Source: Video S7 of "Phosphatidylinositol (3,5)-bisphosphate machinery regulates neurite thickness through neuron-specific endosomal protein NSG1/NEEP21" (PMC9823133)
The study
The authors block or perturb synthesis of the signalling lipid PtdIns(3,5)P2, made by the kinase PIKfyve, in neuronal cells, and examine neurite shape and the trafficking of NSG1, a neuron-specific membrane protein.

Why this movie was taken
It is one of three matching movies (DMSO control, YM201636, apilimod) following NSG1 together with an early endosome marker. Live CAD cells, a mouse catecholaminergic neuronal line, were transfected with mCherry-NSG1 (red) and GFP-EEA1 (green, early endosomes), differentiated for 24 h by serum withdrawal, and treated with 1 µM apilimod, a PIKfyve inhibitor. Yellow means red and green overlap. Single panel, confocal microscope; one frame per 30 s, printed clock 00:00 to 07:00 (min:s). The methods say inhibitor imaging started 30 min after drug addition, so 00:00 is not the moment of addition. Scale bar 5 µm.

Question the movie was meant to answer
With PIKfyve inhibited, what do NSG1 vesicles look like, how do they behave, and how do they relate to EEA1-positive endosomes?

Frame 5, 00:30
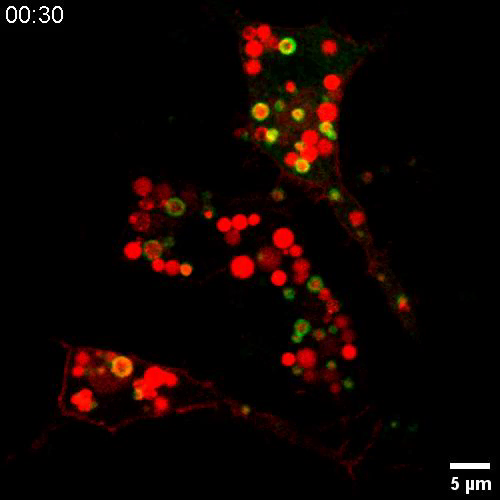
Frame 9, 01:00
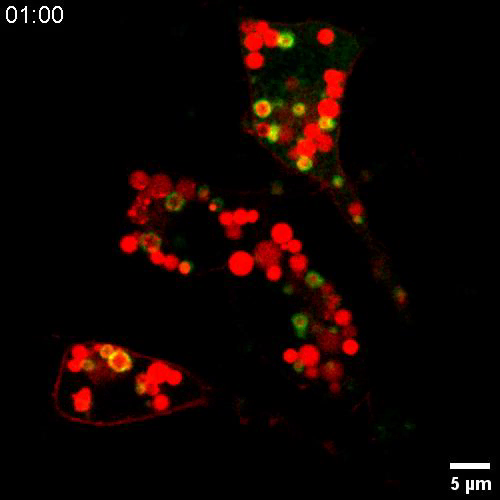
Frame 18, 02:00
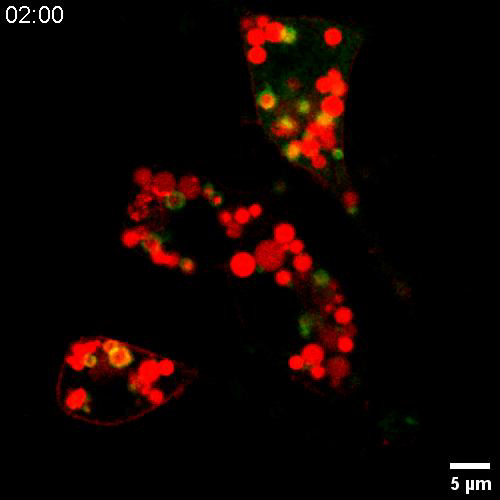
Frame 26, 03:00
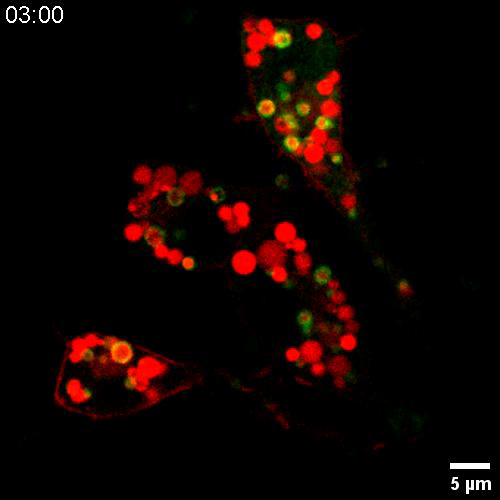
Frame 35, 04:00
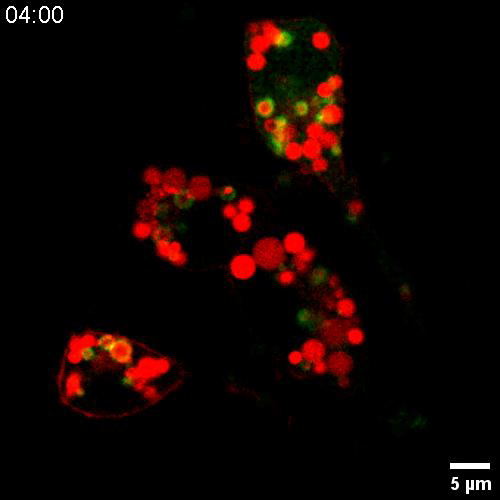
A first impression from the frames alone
Largest dim NSG1 body appears to wedge its neighbours apart, so its growth may be real. The notes left this body's growth to about 4 µm as possibly a focus effect. The two bright flanking bodies give a partly independent ruler. By eye on the close-ups, their centres separate from roughly 6 µm at the start to about 7 µm by 04:00, with some back-and-forth, and stay near that. Meanwhile the dim body widens and shifts outward between them. At 04:30, when the neurites come back into view much as early on, the dim body is still large. Swelling during the movie would mean water entry or membrane delivery continues more than 30 min after drug addition. A body squeezed upward between its neighbours would also separate them.

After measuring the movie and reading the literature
Dim vacuole slips between neighbours; growth unproven
In a drug-treated nerve-like cell one large swollen compartment looks as if it grows and pushes two neighbours about 1 µm apart, but without depth images this cannot be told from a ball that started above or below the imaging plane and slid between them, possibly with slow real swelling on top.

Blocking PIKfyve makes endosomes swell into vacuoles. The question was whether one large dim NSG1 vacuole (D) keeps growing in this 7 min movie and wedges two bright neighbours (L, U) apart. The deciding test, a z-stack, does not exist, so cause is untested. Everything below concerns one body in one cell.

Seen: over 15 distinct time points L-U rises from 5.92 to about 7 µm and D's apparent diameter from 2.80 to 4.10 µm; a second edge measure agrees from 01:00. D crosses the L-U line, and separation peaks when the three are nearly in line.

Focus is a serious problem. The plane left the substrate early and never returned: neurite signal 11.3 at 00:00, 0.07 at 02:30, 1.06 at 04:30. D's size changes follow it (rho -0.73), and 4 of 4 dim bodies dip at 04:30. When D's disc is small its edge is blurred, and when large it is sharp, as expected for a sphere first cut away from its equator (simulation). At 02:30 D overlaps U in projection while already 97% of final diameter, implying about 1.4 µm height difference if they touch. This overlap is only about 1 px and seen at 3 of 15 time points.

Spacing is a weak ruler. Of 9 pairs measured, 6 vary by at least 1.2 µm, including pairs D does not separate. Vacuoles in this cell simply rearrange.

Against my reading: D's rise survives focus correction (0.076-0.107 µm/min from 01:00; 0.068-0.113 after 02:30). At similar focus D is 3.40 µm at 01:30 and 3.92 at 05:30. L-D lengthens in step with D's radius from 01:00. The index reports stage focus, not D's own height, so none of this proves growth. Brightness does not discriminate.

Vesicles clearly enlarge during imaging in 1 of 4 other movies opened: S4, apilimod, median blob 0.69 to 1.03 µm in 24 min; the DMSO movie stays at 0.74 µm for 5 min. The source already says enlargement occurs 30 min to 1 h after drug, and its Figs 5, 7 and S6 show larger vesicles in fixed or knockdown cells. PMC6150535 reports apilimod vacuoles within 20-40 min and bafilomycin reversal; PMC10803372 gives osmotic swelling.

Verdict: observation confirmed, interpretation undecided. Bodies coming level and slipping past each other about 50%, growth wedge 28%, general rearrangement 17%, rigid focus drift 5%. Continued swelling would be ordinary for this drug. Low interest.

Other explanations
(1) Real swelling wedges L and U: about 28%. FOR: the residual slopes above; longer D-L (+0.41) and D-U (+0.50) explain more of the L-U change than the angle does (6.76 against 6.10 µm); the same drug enlarges vesicles in S4. AGAINST: projected overlaps, size tracking focus, edge sharpening, and the high base rate of pair movement.
Brightness does not decide. From 01:00 fixed-content dilution predicts 100 for D, seen 154, but the 01:00 diameter may not be the true one. From 02:30 it predicts 174, seen 154; E 178 against 182, F 145 against 117, K 116 against 137. Bleaching was not measured.
(2) General rearrangement of vacuoles in a moving cell: about 17%, raised after the base-rate test (6 of 9 pairs); the L-S pair also separates by 0.74 µm.
(3) Pure focus drift of a rigid cluster: about 5%. It cannot alter lateral centre distances of rigid spheres.
(4) Clipping of L and U biases their diameters; symmetric clipping should hardly move centres (inference).

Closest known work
Nearest: PMC9823133 (source, opened): same cells, drug, reporter; enlargement at 30-60 min stated. Left as new: only the tracked geometry of one body and its neighbours.
PMC6150535 (opened passages): apilimod vacuoles in HEK293 from 20 min, nearly all cells by 40 min at 100 nM, prevented or reversed by bafilomycin; already the V-ATPase test the reader proposed; no single-vacuole tracking.
PMC10803372 (opened passages): vacuolation after PIKfyve inhibition attributed to proton-driven NaCl and water entry; other cells, mainly SB203580 for 24 h.
PMC8610251 (opened passages): apilimod makes lysosomes fewer and larger at unchanged total volume, by z-stacks; imaging photodamage can block it; populations.
PMC9242644, PMC9304791: search abstracts only, not opened.
One search for swollen organelles displacing neighbours gave no match; this is a thin search.

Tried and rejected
04:30 as an unbiased refocus: rejected, focus index 1.06 against 11.3. 'D had nearly stopped growing by 02:30' (first draft): withdrawn, since focus-corrected slopes after 02:30 remain positive. 'Brightness argues against water swelling' (first draft): withdrawn as undecided. Correlation of inferred height offsets (0.86, 0.82): compatibility only, all share a time trend. L as size ruler: saturated. T and V tracks jumped between bodies and were dropped; early K unreliable. Checks gave no data. Main-movie blob-size median too focus dependent.

